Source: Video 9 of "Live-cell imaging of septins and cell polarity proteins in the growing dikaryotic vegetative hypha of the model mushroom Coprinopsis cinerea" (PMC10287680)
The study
The authors tag septins, cell polarity proteins, actin and nuclear proteins with fluorescent proteins and film them in living vegetative hyphae of this mushroom. The hyphae are dikaryotic: a cell carries two compatible nuclei, which divide together with formation of a side outgrowth called a clamp cell.

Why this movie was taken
It follows a polarity protein and a nuclear marker in the same hypha (strain Dik#33). CcSpa2-EGFP (green) labels Spa2, a component of the polarisome; mCherry-CcSumo1 (red) labels a SUMO protein, used here to follow the nuclei. Untagged native proteins are also present. Spinning-disk confocal microscope. Four stacked panels show the same field: bright field (BF), green, red and merge. A yellow arrowhead marks the same position in each panel; its meaning is not stated. Frame interval is not stated and no clock is visible in the frames checked. The scale bar length is not stated for the movie (10 µm in the related figure).

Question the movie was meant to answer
Where are CcSpa2 and CcSumo1 in the hypha, and does either distribution change during growth and the nuclear division cycle?

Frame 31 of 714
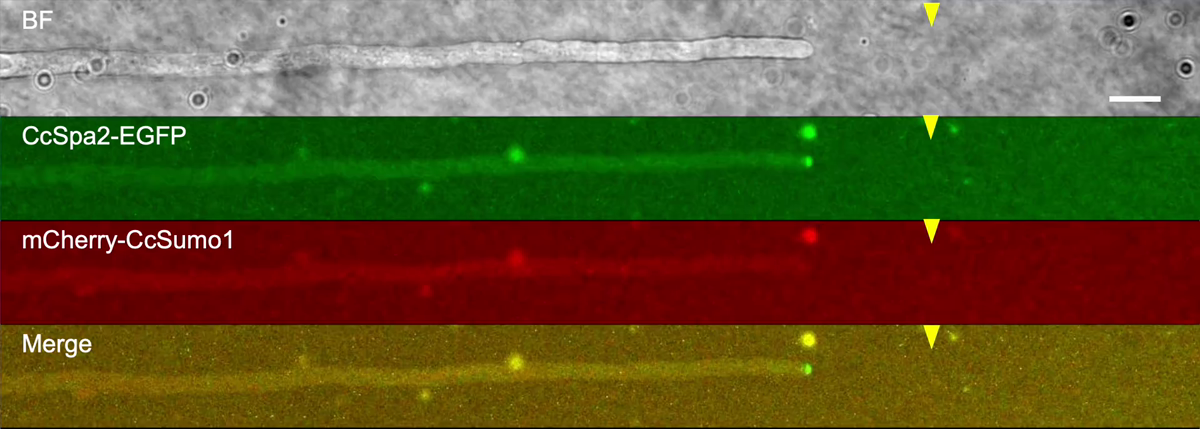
The apical cell of a dikaryotic *Coprinopsis* hypha is set up for polarised growth, with CcSpa2-EGFP concentrated in one compact spot at the very apex of its smooth, rounded tip. In other fungi, Spa2 is a polarisome scaffold that works with formins (PMC3265482). The formins nucleate actin cables that guide secretory vesicles to the apex, where new membrane and wall are added. The tip spot therefore probably marks the active growth site, although a single frame cannot show elongation. Fainter CcSpa2 signal along the cell suggests a cytoplasmic pool, though autofluorescence may contribute.

mCherry-CcSumo1 is faint and spread along the hypha, with no enrichment at the tip and no clearly resolved pair of nuclei. SUMO is a small modifier attached to many proteins, often nuclear ones, so nuclear accumulation would be expected in interphase; the nuclei may be out of focus, or the marker may currently be dispersed. The stage of the nuclear cycle is therefore uncertain. Bright dots outside the hypha appear with both markers and are not polarisomes.

No clamp is growing at the marked site, which still lies ahead of the tip and which the movie's title card names as the place where a clamp will emerge. Far behind the tip, a rounded bump on the hyphal flank looks like an older clamp, left by a previous division. The test is whether Spa2 stays at the apex or moves to a clamp or septum site as the two nuclei divide, and whether SUMO redistributes with them.

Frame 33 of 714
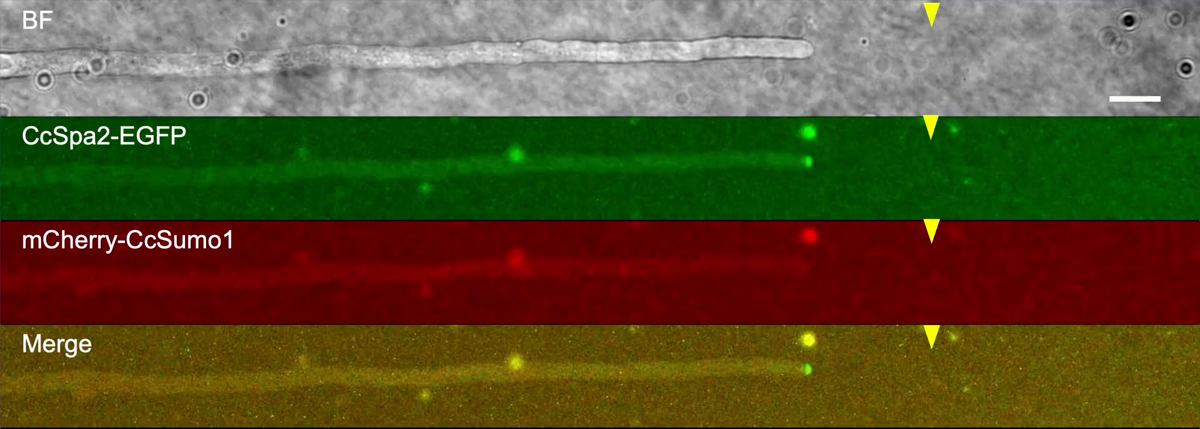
The hypha has had no time to change: this frame repeats the same acquisition as the one before, down to its background noise, so it is the same instant of the cell's life. The unmoved tip and the single CcSpa2 spot at the apex therefore say nothing about whether growth has paused or how stable the polarisome cluster is. Acquisitions are 20 s apart, so growth has to be judged from the next new one.

The picture itself is unchanged: mCherry-CcSumo1 is diffuse along the cell, and a faint SUMO bulge sits beside the older clamp-like bump at the rear, too weak to call a nucleus. No new clamp or second Spa2 site is present, and the nuclear stage remains unresolved.

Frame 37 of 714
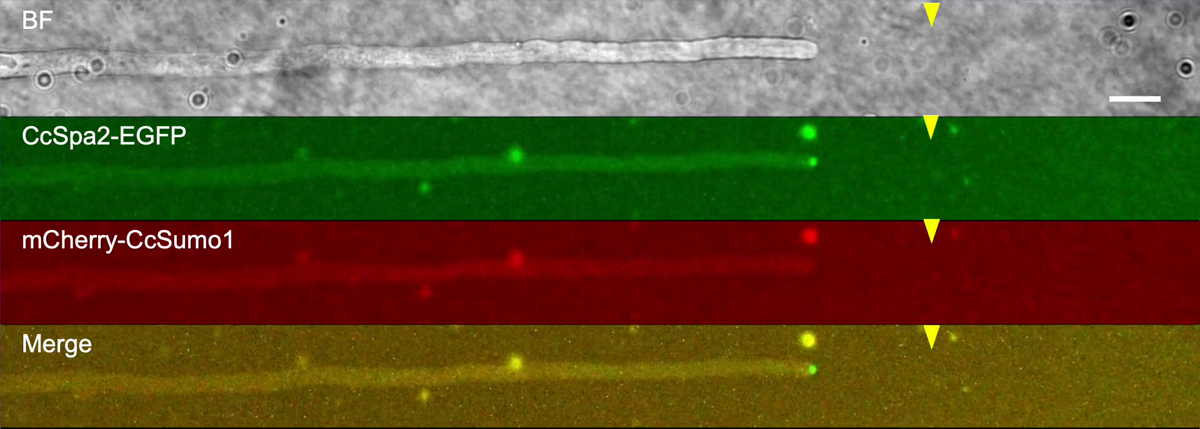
The apical cell is now visibly extending, and its polarisome moves with the new tip. The rounded apex has advanced by about a tenth of the scale bar, or 1 µm, and the CcSpa2 spot has moved forward by a similar amount. The bright dots outside the hypha stay put, so this is growth rather than field drift. That makes the spot's role as a marker of the active growth site more convincing: Spa2 keeps its place at the apex as the surface there expands, probably through continued capture or recycling at the front while vesicles deliver membrane and wall material.

The advance arrives in one step because the preceding frames repeat a single acquisition; it reflects the sampling rather than a pause and jump by the cell.

mCherry-CcSumo1 remains diffuse with no resolved nuclear pair, and no new clamp or second Spa2 site has formed. Tip growth continues, but the nuclear stage is still unknown.

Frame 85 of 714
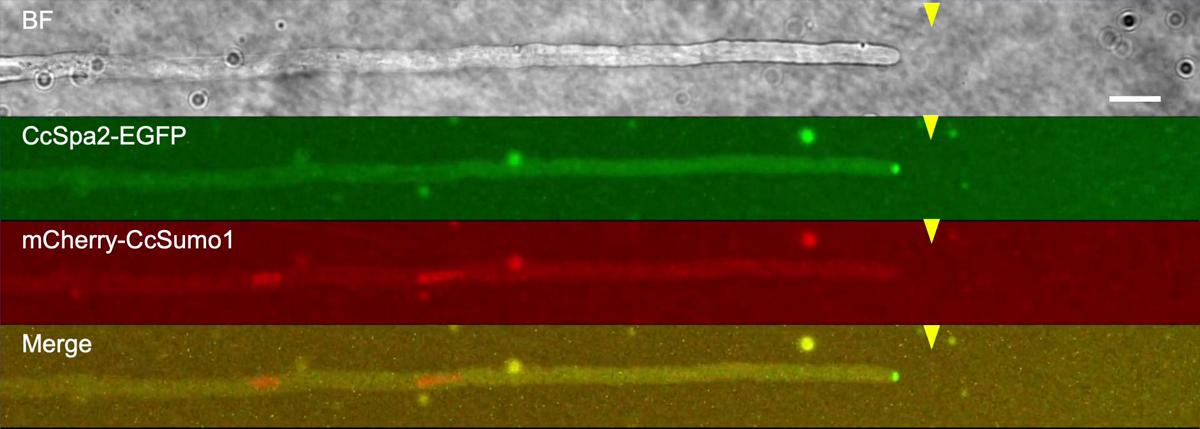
Two compartments that are probably the dikaryon's paired nuclei have now become visible, as mCherry-CcSumo1 gathers into two elongated patches far behind the tip. They emerge faintly from the diffuse signal about halfway through the interval and brighten while moving forward. The leading patch first pulls away from the other, then both advance more than twice as fast as the apex, about three and a half scale bars apart. This suggests active transport, probably on microtubules with dynein as in other fungi, and drag may explain their stretched shapes.

The trailing patch is only about one scale bar ahead of the older clamp-like bump when first seen, and both paths lead back toward it. A third, tiny SUMO dot starts to brighten at that bump and stays there. This pattern fits a division that has just finished at the older clamp: two daughters travelling into the apical cell and a third held in the clamp, all re-importing SUMO. The earlier diffuse signal was then probably mitotic dispersal, although the division itself came before the view.

Meanwhile the apex extends by about 1.6 scale bars, at roughly 1.6 µm per minute, with CcSpa2 still in one compact apical spot. Tip polarity therefore persists as SUMO returns to nuclei; Spa2 shows no matching nuclear patches.

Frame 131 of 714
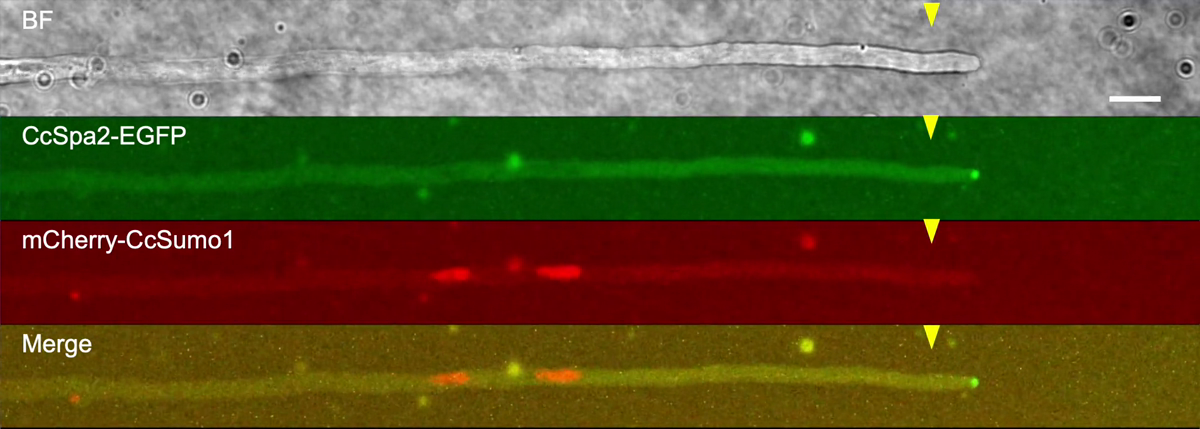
The two nuclei are catching up with the growing tip and drawing closer together, as they take up their places in the apical cell. The trailing nucleus advances about 3.7 scale bars and the leading one about 2.4, against 1.6 for the apex, so their spacing shrinks from about 3.5 to 2.2. Both are fastest early on. The leader then slows to roughly tip speed, while the follower still gains. This looks like regulated positioning rather than passive carriage by cytoplasmic flow, probably through microtubule motors with the forward pull easing as the pair nears its preferred distance from the apex.

mCherry-CcSumo1 brightens in both nuclei, which become plumper and more compact. As it does, the diffuse CcSpa2 signal dips at each nucleus, to roughly two thirds of the neighbouring cytoplasm at the trailing one. The two markers now report opposite sides of the nuclear envelope: SUMO is concentrated inside, while Spa2 is largely kept out. Continued import and nuclear expansion after division would fit, although better focus may contribute. The SUMO dot at the older clamp also brightens strongly without moving, as expected of a third daughter nucleus held there.

CcSpa2 stays in a single apical spot through steady extension, with no second site or new clamp, so nuclear repositioning leaves tip polarity undisturbed.

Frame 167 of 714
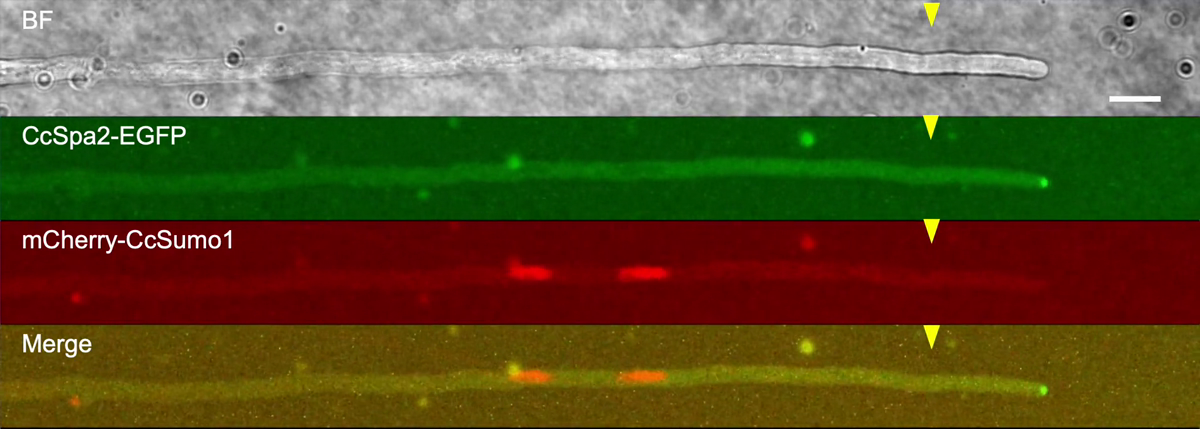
The nuclear pair has stopped closing up and now travels with the growing tip, as if it has nearly reached its preferred position in the apical cell. The apex extends steadily by about 1.3 scale bars, while the leading and trailing nuclei advance about 1.6 and 1.5. Their spacing stays near 2.1 to 2.2, with small fluctuations, and the leader's distance to the apex shrinks only from about 8.2 to 7.9. The follower's earlier catch-up has therefore ended. Matched speeds with slight independent shifts suggest that both nuclei are positioned by a shared system, probably microtubules and motors, although cytoplasmic flow could contribute.

mCherry-CcSumo1 stays concentrated in both elongated nuclei, consistent with interphase. The bump on the trailing nucleus is a fixed dot outside the hypha that it passes, not a nuclear change.

CcSpa2 keeps its single apical spot, without nuclear enrichment or a second site. With no clamp visible, growth and nuclear migration continue without signs of division.

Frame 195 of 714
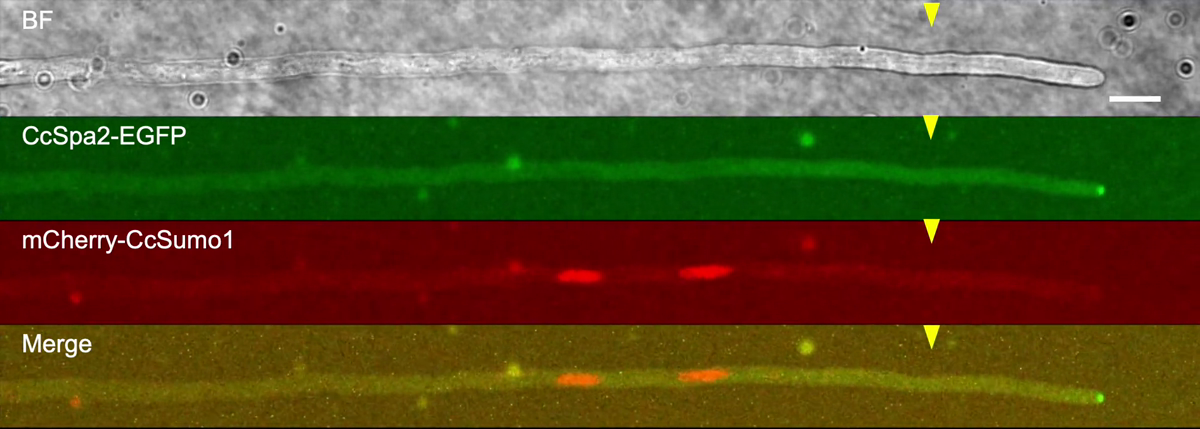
The leading nucleus keeps pace with the growing tip, while its partner begins to lag, so the pair is not held at a fixed spacing. The apex and leader each advance about 1.2 scale bars, leaving the leader about 7.9 behind the tip. The follower moves only about 0.95, and the spacing widens from roughly 2.2 to 2.5, mostly in the later part. This modestly weakens my earlier idea of a settled pair: each nucleus probably responds to its own balance of motor forces, with the leader more tightly matched to tip extension. Uniform cytoplasmic flow alone would not easily explain the difference.

Both nuclei remain compact, elongated and rich in mCherry-CcSumo1, consistent with continuing interphase. The leader tilts as it follows the bend in the hypha, and the follower regains a smooth outline once past the outside dot.

CcSpa2 still occupies one apical spot that advances with the tip. No clamp or second polarity site has appeared, so there is no sign yet of preparation for division.

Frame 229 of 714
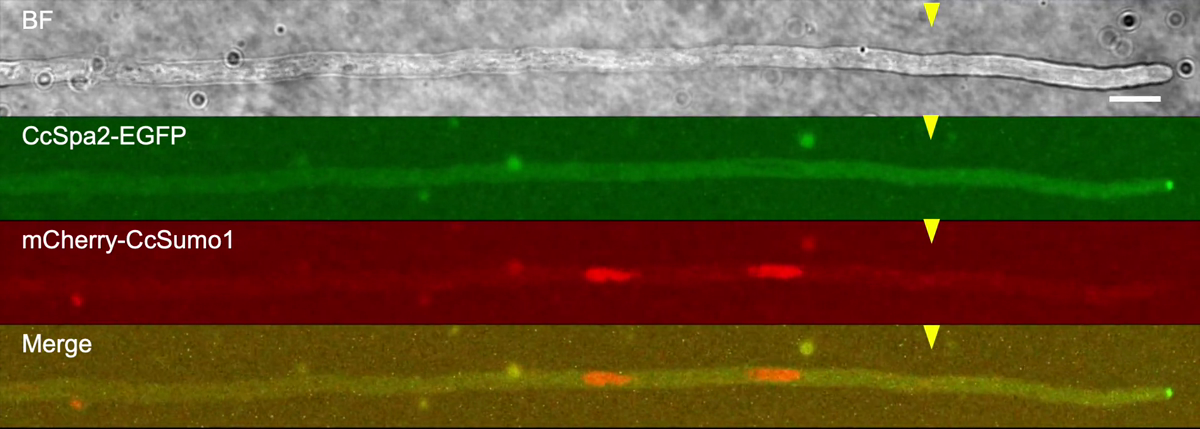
The trailing nucleus stalls while its partner stays locked to the growing tip, so the pair is now clearly separating. The apex and leader each advance about 1.4 scale bars, keeping the leader about 7.9 behind the tip. The follower hardly moves for roughly the first third, then resumes at about half the leader's speed, and the spacing opens from 2.5 to 3.3. A stall in one nucleus while the other advances strengthens the case for separately regulated forces on each, rather than shared flow.

As the follower restarts, its front draws out into a narrow taper. In other fungi, nuclei can be pulled by microtubule motors through the spindle pole body, so this is probably a point of forward pull, although neither structure is labelled. mCherry-CcSumo1 stays concentrated in both nuclei, consistent with interphase.

The hypha also turns gently as it elongates, and CcSpa2 remains a single spot at the apex through the turn, consistent with polarisome position following or guiding growth direction. No clamp is visible.

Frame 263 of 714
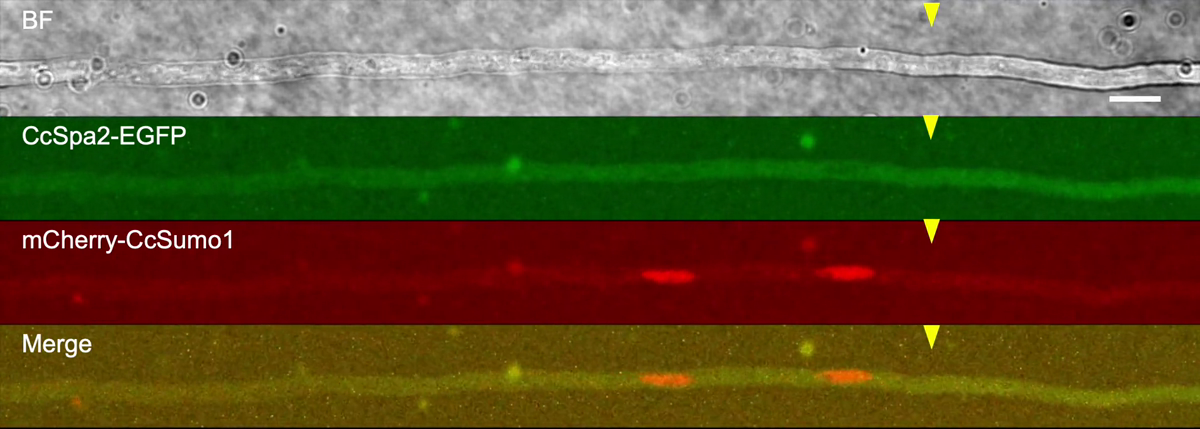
The trailing nucleus recovers from its stall and moves forward in bursts, so the pair stops separating quickly but does not close up. It advances about 1.15 scale bars against the leader's 1.35, and the spacing ends near 3.5 after briefly narrowing to about 3.2 when the follower surges past mid-interval, then pauses. Such stop-and-go movement beside a steadier leader fits intermittent motor engagement on each nucleus, though no motors or tracks are labelled. The follower's narrow front has rounded back into a compact spindle shape although it now moves faster, so the taper was at most a transient sign of forward pull.

The apex grows out of view about midway, with CcSpa2 still in its single spot and the leader keeping pace until then. The spot's disappearance is therefore not polarisome disassembly, and later tip behaviour cannot be followed here.

mCherry-CcSumo1 remains concentrated in both nuclei, consistent with interphase. The arrowhead site ahead of the leader shows no clamp or Spa2 enrichment.

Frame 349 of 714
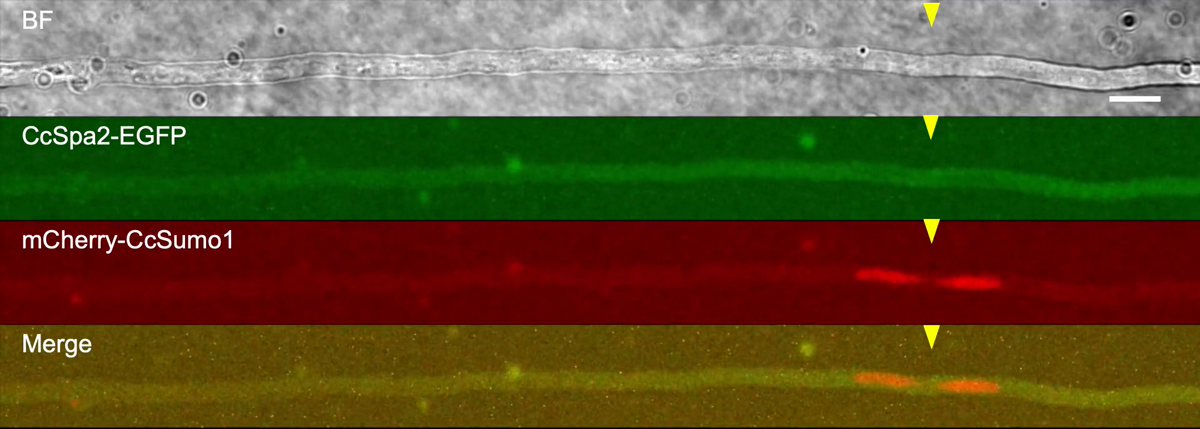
The two nuclei are now coming together, with the trailing nucleus closing the earlier gap. It advances about 4.2 scale bars against the leader's 2.4, so their spacing falls from roughly 3.5 to 1.6. The approach is gradual at first and fastest at the end, when the follower surges and the leader slows. The leader's average pace is also about a third below its last interval, though with the apex out of view its link to tip growth cannot be checked.

In dikaryons, paired nuclei often draw close before conjugate division, so this may be preparation for mitosis, probably driven by microtubule motors. The earlier separation was therefore temporary. Both nuclei end more stretched, with tapered ends facing each other, consistent with pulling or drag.

mCherry-CcSumo1 remains nuclear, so there is no sign of mitotic dispersal. The leader has passed the arrowhead, which now lies between the nuclei. No clamp or local CcSpa2 enrichment is visible there, so nuclear approach precedes any detectable new polarity site.

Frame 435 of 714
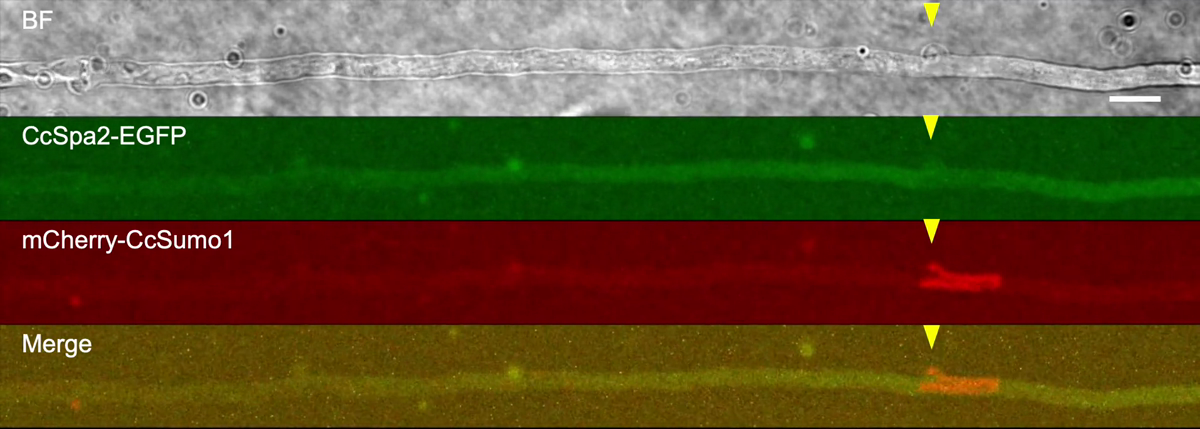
The cell begins building a clamp beside the gathered nuclei, the strongest sign so far of preparation for conjugate division. CcSpa2 first condenses into a small spot on the hyphal flank at the arrowhead as the nuclei meet, and a rounded outgrowth then becomes visible there in bright field. A new polarisome therefore probably directs growth at this side site. The spot shifts slightly rearward and back toward the hypha, as expected at the tip of a backward-curving clamp. It is undetectable at the end, so the cluster has dispersed or left focus, perhaps as clamp extension finishes.

The leading nucleus nearly stops while the follower slides alongside it, leaving them overlapping. A thin mCherry-CcSumo1 projection, apparently from the leader's rear, reaches into the clamp, probably pulled by cytoskeletal forces. SUMO still fills both nuclei, so clamp formation and nuclear entry precede any visible mitotic dispersal.

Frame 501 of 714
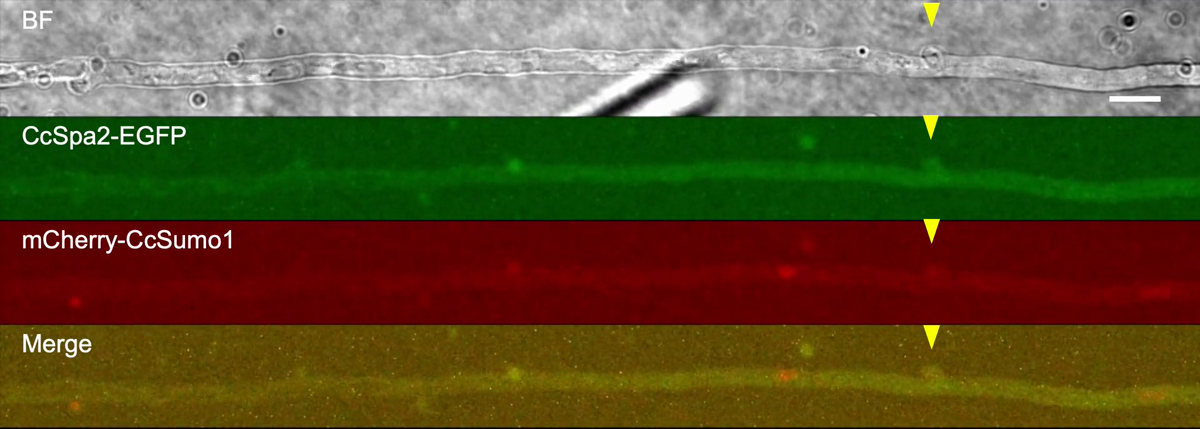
The dikaryon now appears to pass through conjugate mitosis. mCherry-CcSumo1 drains from both gathered nuclei together within about two minutes, leaving dim outlines in place, while the SUMO signal in the surrounding cytoplasm rises. Loss inside with gain outside argues for release, probably as the envelopes become permeable, rather than a focus change. Semi-open mitosis with transient envelope rupture is known in the basidiomycete *Cryptococcus* (PMC6392335). The zone of weak CcSpa2 at the nuclei also fades a few minutes later, as expected once the barrier is lost.

After roughly seven minutes with no nuclear patches, SUMO reappears faintly on both sides of the clamp. The rear patch moves backward and the front patch forward faster, ending about seven scale bars apart. These are probably daughter nuclei re-importing SUMO while being separated. This strengthens the idea that the movie's early diffuse signal followed a previous division. Four daughters are expected, and this study's histone-labelled nuclei show one behind, one in the clamp and two ahead, but only two patches are clear here. A haze in the clamp could hide a third.

During this stage CcSpa2 also gathers in a diffuse zone across the hypha at the clamp base, reaching about a third above its flanks without a matching SUMO rise, and fills the clamp. This suggests recruitment of polarity machinery to the division site, perhaps for septation; Spa2 is reported at septa in *Ashbya* (PMC3265482). No sharp ring or spot is resolved.

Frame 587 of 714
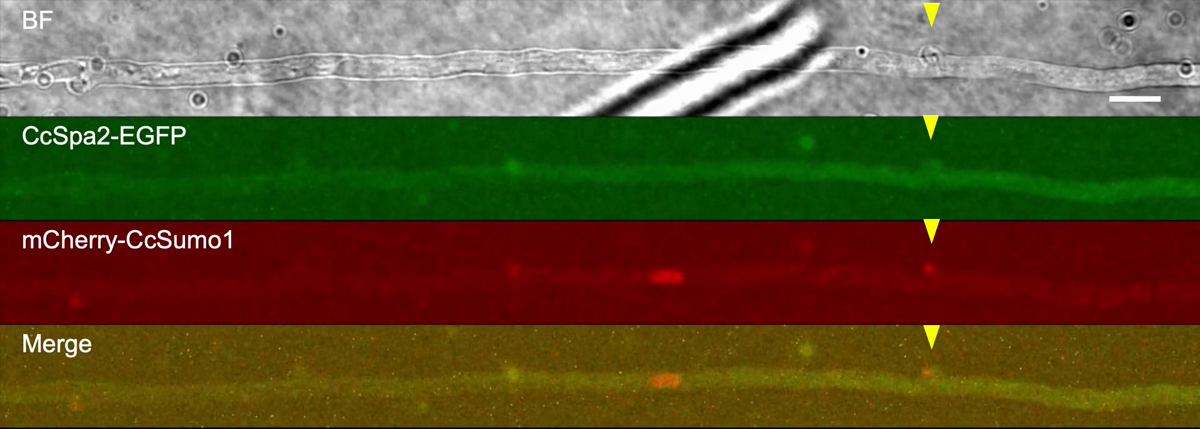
The cell now walls off its division site: a thin cross-wall becomes visible in bright field, running from the clamp base across the hypha. The diffuse CcSpa2 zone that occupied this position fades to the level of its flanks as the wall appears. This order fits transient recruitment of polarity machinery before or during septation, although neither actin nor septins are labelled here.

The division products are sorting into their places on either side. mCherry-CcSumo1 gathers into a compact dot inside the clamp, sharpening from the earlier haze while the clamp's CcSpa2 signal weakens. It is therefore probably a daughter nucleus held in the clamp and re-importing SUMO. In this study's histone movies, one daughter nucleus sits at the same place.

The rear daughter backs away quickly, slows sharply, then turns slightly forward, a net retreat of about 2.4 scale bars that leaves it about five bars behind the clamp. Its SUMO brightens and its outline becomes plumper, consistent with nuclear re-formation and import. The reversal suggests a changing balance of motor pulls. The front patch leaves the field early, so whether it held two nuclei stays open.

In clamp-forming fungi, the clamp nucleus waits until the clamp fuses with the subapical cell, then rejoins its partner, restoring the dikaryon. Neither fusion nor release is visible yet.

